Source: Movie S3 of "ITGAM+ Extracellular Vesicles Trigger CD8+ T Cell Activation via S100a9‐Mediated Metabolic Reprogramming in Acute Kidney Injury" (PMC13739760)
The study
The authors study small extracellular vesicles (sEVs) in mouse kidneys after ischemia-reperfusion injury. They sort the vesicles that carry the myeloid marker ITGAM and test how these affect CD8+ T cells.

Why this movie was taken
To watch the vesicles and T cells together in live culture. Primary CD8+ T cells from mouse spleen, on poly-L-lysine-coated chamber slides, were given ITGAM+ sEVs from injured kidneys. Green is the vesicle dye PKH67 (one passage of the text says PKH26); red is MitoTracker Deep Red, which labels the T cells' mitochondria. The methods describe overnight incubation with vesicles, then two-colour imaging at 37°C on a Nanoimager, with 5-min intervals over 40 min; how this maps onto the movie frames is unclear. The first frame is marked T0. The last frame has no time label and shows part of a software button, so it appears to be screen-recorded; whether it is the same field is unsure. Single panel; scale bar 5 µm.

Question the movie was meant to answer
Where is the green vesicle signal relative to the T cells and their red mitochondrial signal, and does this change over time?

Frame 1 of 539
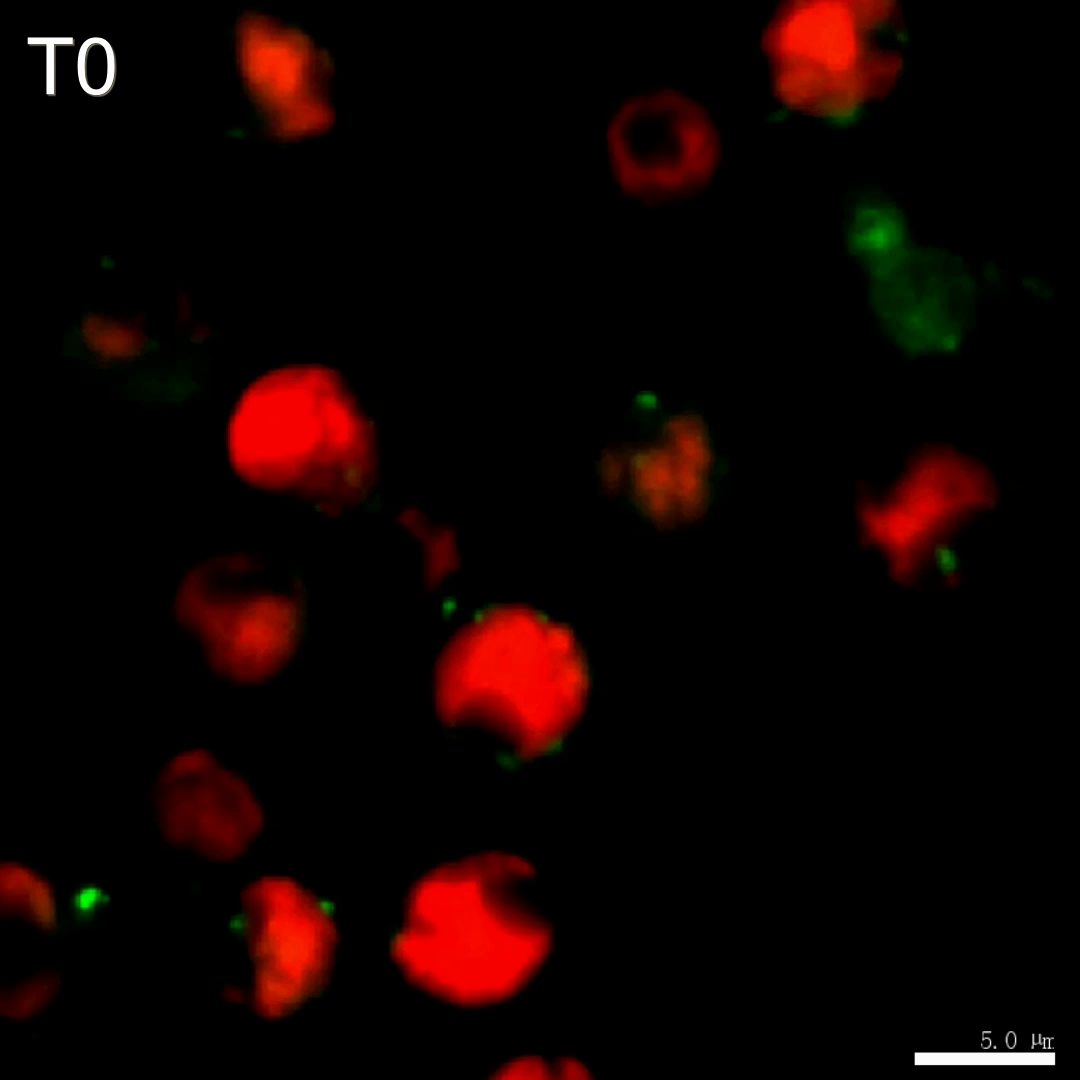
Splenic CD8+ T cells are small lymphocytes with a thin rim of cytoplasm around a large nucleus, so their mitochondria are squeezed into that rim or gathered on one side. MitoTracker Deep Red loads according to mitochondrial membrane potential and mass. The ITGAM+ vesicles, probably shed largely by myeloid cells in the injured kidney, carry PKH67 in their membranes. Vesicles can bind a T cell's surface, fuse with it or be endocytosed, and the experiment asks which compartment their dye occupies and whether it moves toward the mitochondria.

At T0 vesicle contact has already happened, as expected if this follows the overnight incubation. PKH67 puncta sit mostly at the edges of T cells, several dotting the rim of one strongly loaded cell, while a few lie free between cells. Single sEVs are below the resolution limit, so the larger spots are probably clusters or dye aggregates; related PKH26 forms particles indistinguishable from labelled vesicles [PMC12087298]. Fainter, diffuse PKH67 is present too, overlapping MitoTracker in several cells and forming a crescent on the side away from the mitochondria in another, which suggests dye already in membrane or cytoplasm. Most cells retain MitoTracker, often as a crescent or ring around a dark space that is probably the nucleus, but loading varies widely. One rounded body with an attached lobe carries diffuse PKH67 and almost no MitoTracker, perhaps a dying cell with depolarised mitochondria.

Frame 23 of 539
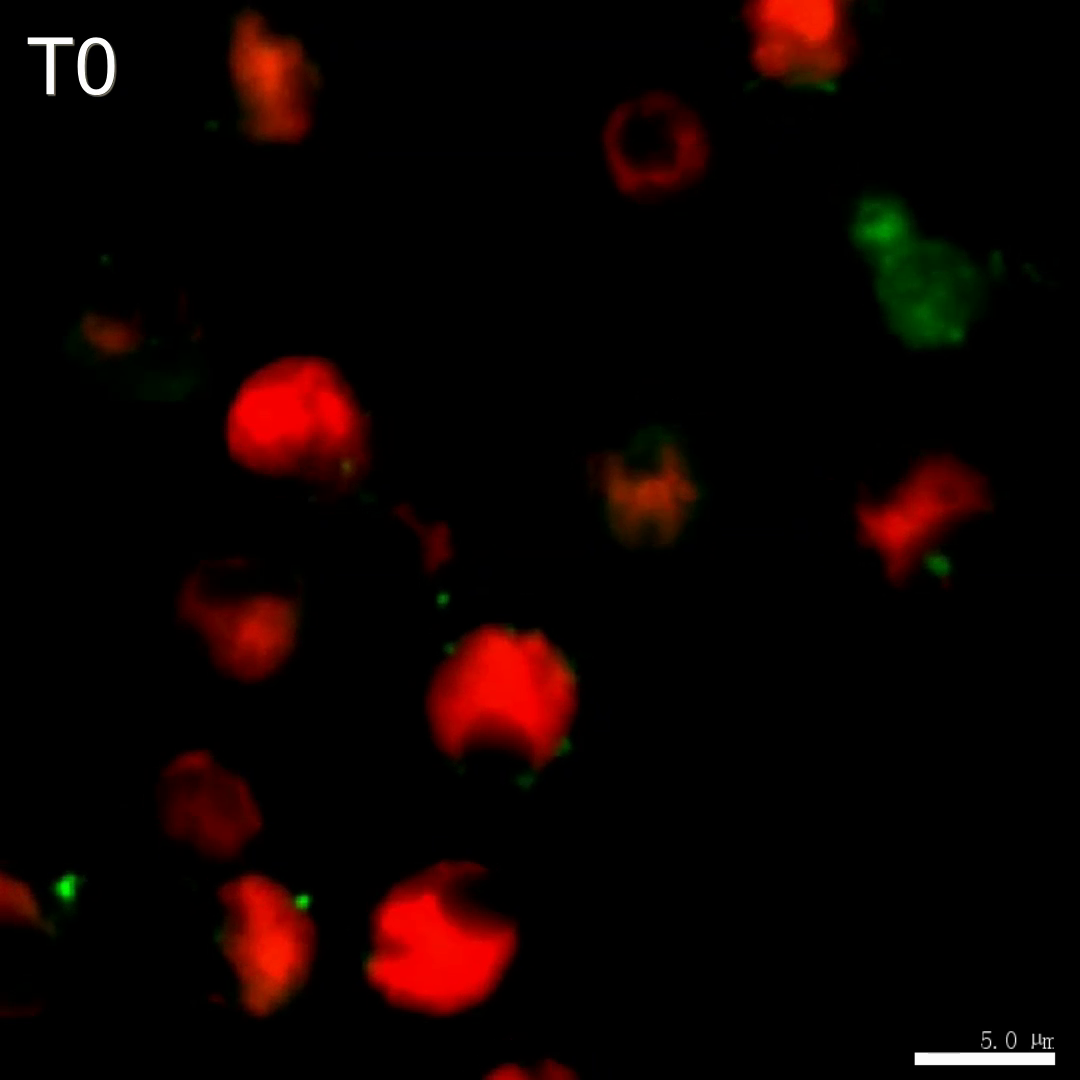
The vesicles at the T-cell rim behave as if tethered to the cells. As one strongly loaded cell shifts and turns slightly, its MitoTracker-free notch and several PKH67 puncta at its edge rotate together in the same direction, whereas the isolated punctum nearby does not follow. This co-movement favours adhesion to the membrane, or uptake just beneath it, over chance proximity. Two puncta lie beyond the notch, probably marking the cell's edge around an unlabelled nucleus.

The dying-looking lobed body changes most in vesicle dye: its main part brightens by about half in PKH67 while its small lobe stays level and the T cells' diffuse dye does not rise. It may be taking up dye through a failing membrane, though settling into focus could contribute.

No punctum can be followed into the mitochondrial region. A spot beside the small cell with patchy mitochondria gives way to a faint, diffuse cap while its MitoTracker pattern rearranges; the cell turning or the spot leaving focus would look the same as dye spreading. Likewise, the spot that dims on one side of a lower cell, while its opposite spot persists, is not evidence of internalisation. Neighbouring cells shift in different directions, so stage drift alone does not explain the motion.

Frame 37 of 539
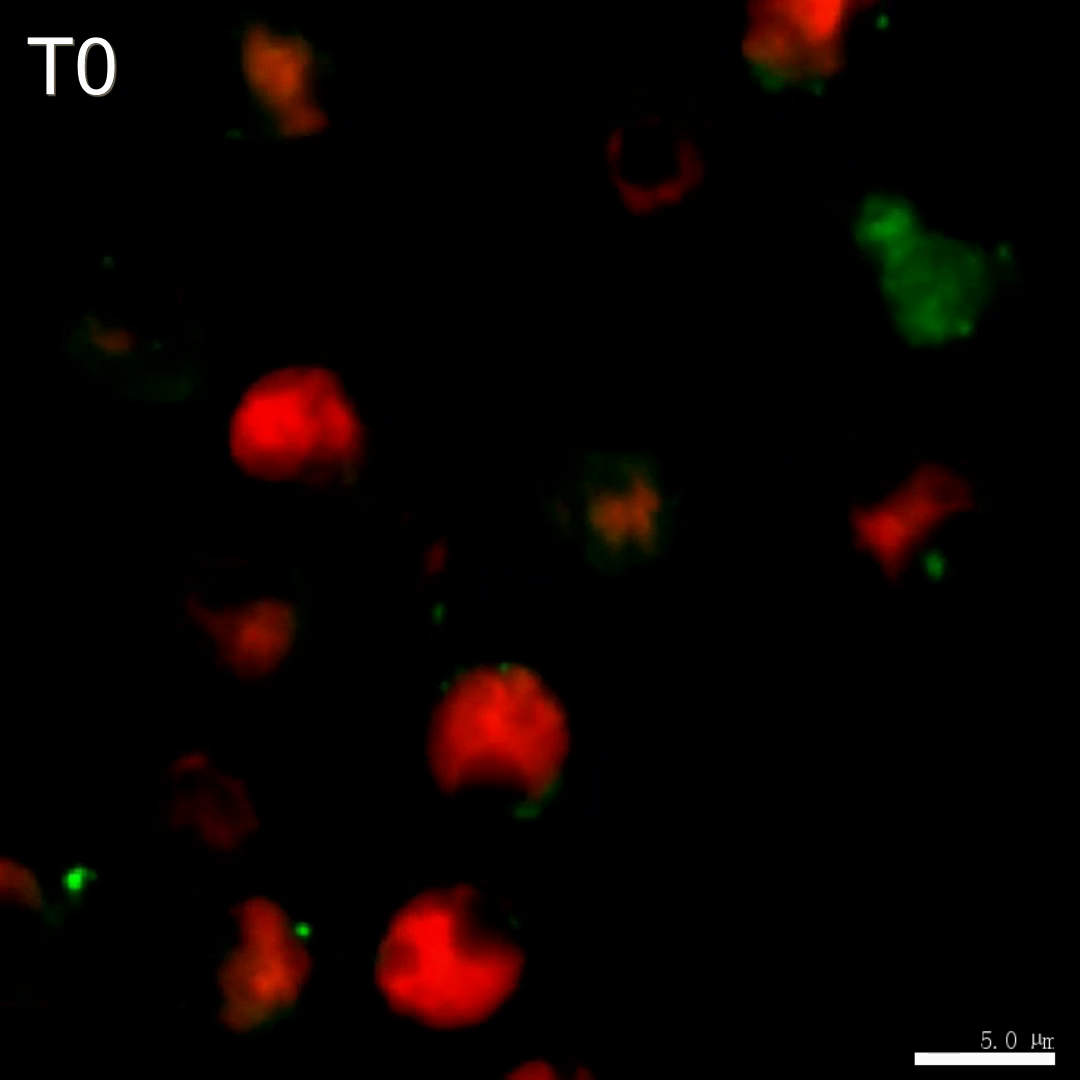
The T cells still carry their vesicles at the surface. The notched cell travels roughly 1.3 µm away from the isolated punctum, and the PKH67 spots around its rim travel with it, while that punctum moves much less. The elongated lower cell carries its bright punctum along in the same way, which strengthens the case for tethering. Beside the notch, two puncta give way to a short patch following the cell edge. Vesicles may be clustering on the membrane, though rotation or focus could also join them. No spot is seen entering the mitochondrial region.

MitoTracker weakens in most cells: the ring-shaped cell thins to a partial rim and the small fragment nearly vanishes. Because the loss is widespread and includes cells with little visible PKH67, bleaching or focus drift is likelier than vesicle-driven depolarisation. Diffuse PKH67 now surrounds the shrinking patchy mitochondria more broadly, consistent with dye in the cell's membranes, but the fading MitoTracker may also be unmasking it.

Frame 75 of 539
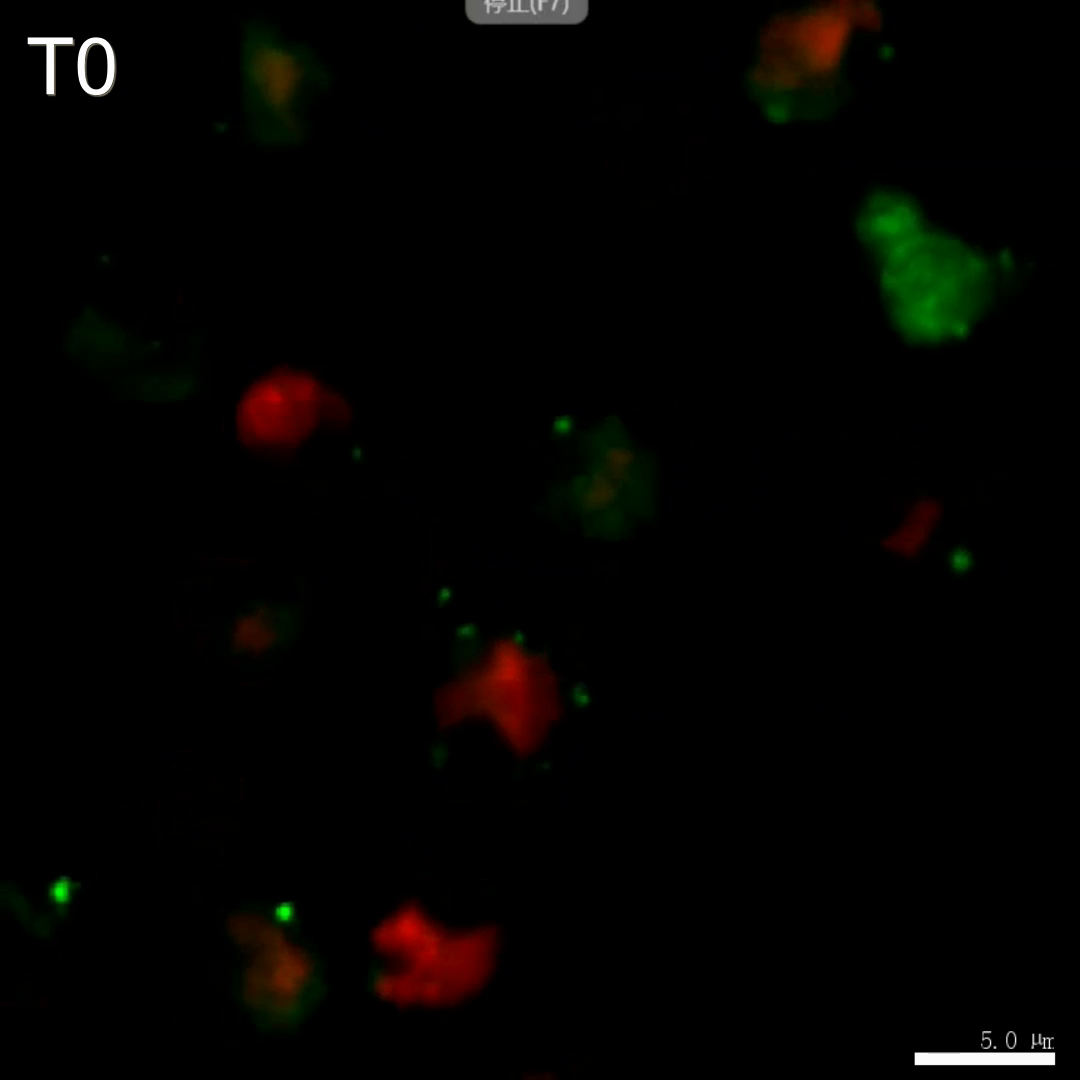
The T cells lose most of their MitoTracker signal while the vesicle dye persists, which makes bleaching a better explanation than defocus. Weakly loaded cells, including the ring-shaped one, disappear first, and bright cells dim toward their densest mitochondrial regions. Phototoxic depolarisation could add to the loss, but cells with few visible vesicles fade too. The apparent shrinkage therefore need not mean that mitochondria contract.

Around the notched cell, PKH67 puncta now stand off from the angular mitochondrial remnant, outlining a boundary roughly 5 µm wide. They probably mark the plasma membrane or the cytoplasm just beneath it. The patch beside the notch separates into spots and one appears farther around the rim, so the earlier clustering was not stable; vesicles may slide along the membrane, or the cell may turn.

Diffuse PKH67 looks clearer around several fading cells, but its level there hardly changes, so it is being unmasked rather than acquired. The dying-looking lobed body differs: the PKH67 in its main part climbs by a further 40% while its lobe does not, so dye probably keeps filling that compartment or it is still turning into focus. A punctum reappears beside the patchy cell, weakening the earlier suggestion that its spot had dispersed into membrane.

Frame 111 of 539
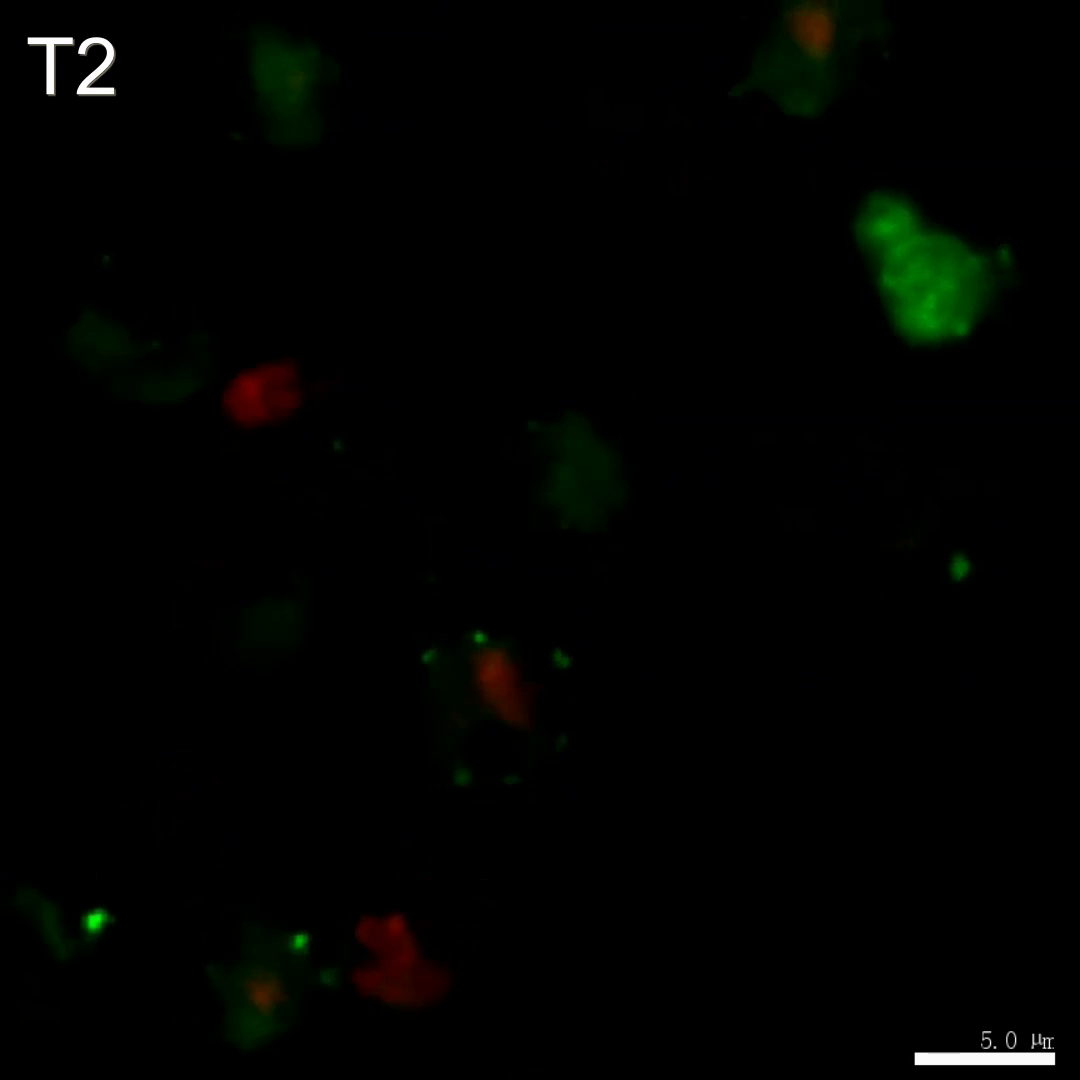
The T cells keep the vesicle dye while their MitoTracker signal continues to fade. By the T2 label, the patchy cell and the ring-shaped cell show no MitoTracker, the former keeping only diffuse PKH67, and brighter cells keep small mitochondrial remnants. Overlap between the two signals falls because one label is disappearing, not because vesicles leave the mitochondria. The dying-looking body does not hold steady: the PKH67 in its main part rises almost another 20%, to roughly three times its starting level, while its lobe and the T cells gain nothing comparable. A dead or leaky cell filling with dye would do this, although focus cannot be excluded.

The notched cell now shows its outline most clearly, with puncta ringing a faint PKH67 haze and a dark, probably nuclear, space beside the mitochondrial remnant. Late in the interval the ring turns together, and the remnant tilts the same way. Vesicles anchored to a turning cell explain this better than independent sliding. The outer punctum above it does not follow and disappears, perhaps by leaving focus.

A spot at the edge of the crescent-shaped cell comes to lie about 1 µm from its mitochondria, between two cells, so its owner is uncertain. No vesicle is seen entering the mitochondria.

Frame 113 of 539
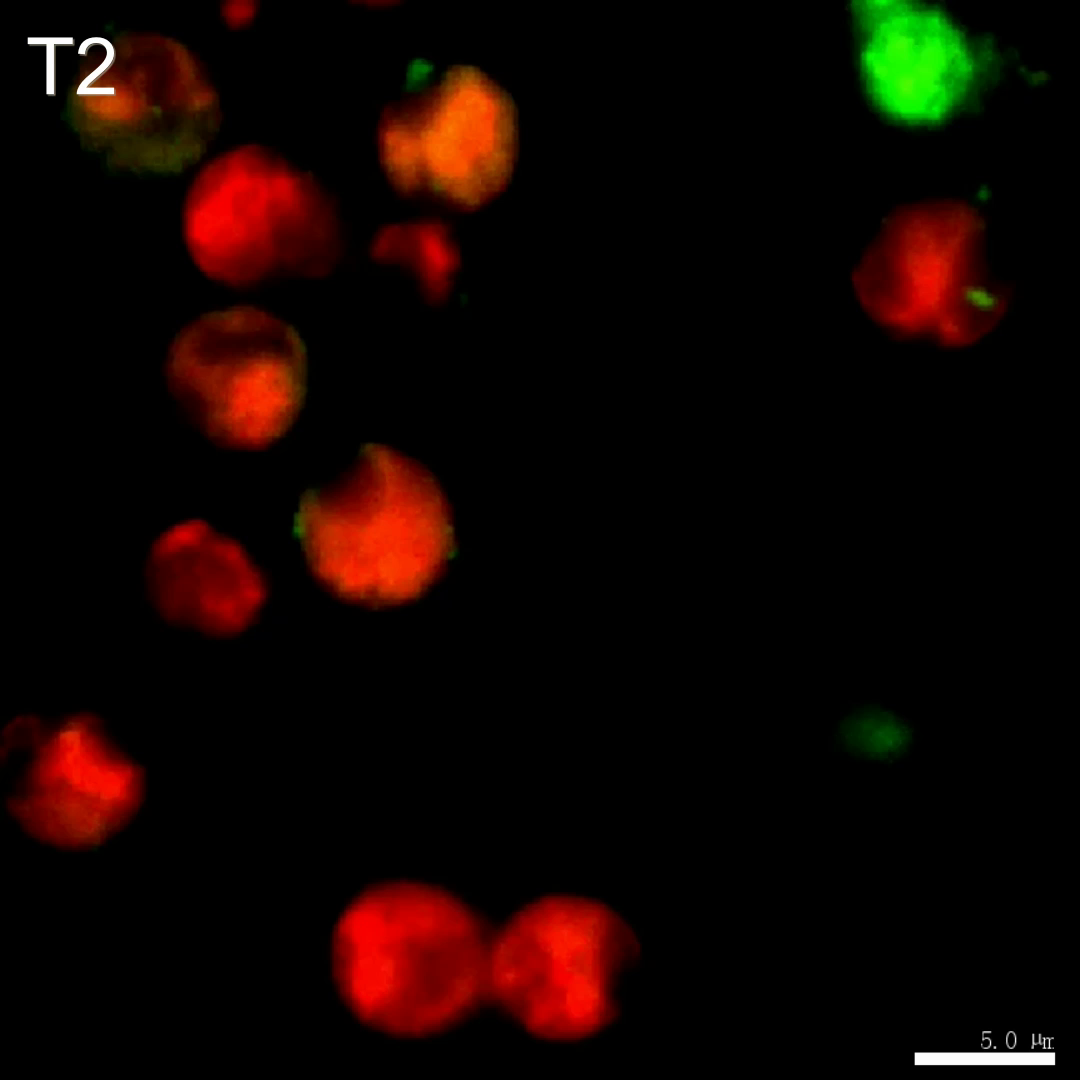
The T cells have not recharged their mitochondria here: MitoTracker returns across the field in a single frame step, so this is a cut to another acquisition. The field overlaps the earlier one. The lobed, PKH67-rich body recurs about 8 µm away with the same trailing granules, and several T cells recur with nearly the same displacement: a large strongly loaded cell, the cell with a dark space above its mitochondria, a small PKH67-poor cell, and the cell whose PKH67 crescent lies opposite its mitochondria. The same cells therefore regain signal they had lost, so the fading was not simply irreversible bleaching; dye dark states, reloading or a change in display or illumination could restore it. Several other cells, including the patchy one, are missing, so some were loosely attached.

PKH67 is brighter in the matched cells and in the lobed body, which display could produce as easily as uptake. A notched cell carries PKH67 at its rim, and another has an elongated spot over its MitoTracker-poor indentation, beside rather than in the bright mitochondria. Two or three others show PKH67 broadly mixed with MitoTracker, consistent with uptake or dye transfer, though out-of-focus overlap would look similar. The touching pair shows almost none.

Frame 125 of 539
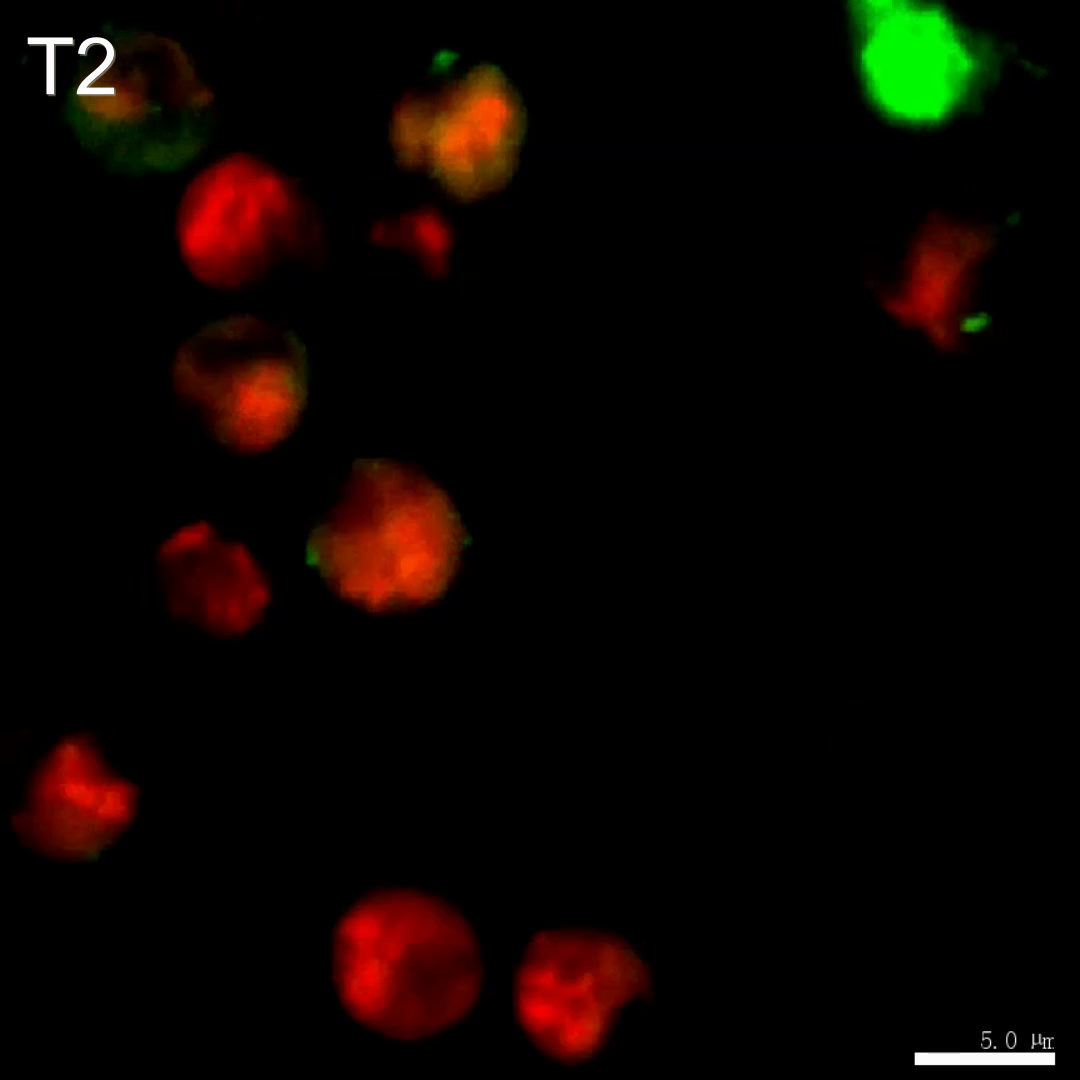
The T cells and their vesicles change only in one step. The opening image is held unmoving until just before this frame, then every cell jumps to a new position and MitoTracker falls by about 40%, so time was probably skipped and neither the speed nor the order of the changes is known.

Across that gap, vesicles keep their places on turning cells. On the cell with the elongated PKH67 spot, that spot and the punctum above it have swung about 20° the same way around the cell, staying about 4 µm apart. The rim puncta on the notched cell have turned about 15° the other way as it moved about 0.7 µm. Opposite turns rule out whole-field rotation and support adhesion to, or uptake just beneath, the membrane. The blurred PKH67 spot far from any cell is gone, probably adrift or out of focus.

The touching pair is now apart, one partner having moved and turned, suggesting a loose contact. That partner shows faint PKH67 at its outer edge, perhaps unmasked or turned into view. The elongated spot sits beside a narrow mitochondrial remnant, but much of this separation comes from MitoTracker fading, so it is not evidence of export. MitoTracker falls in cells with and without obvious vesicles, favouring a bleaching or dye effect over a vesicle effect.

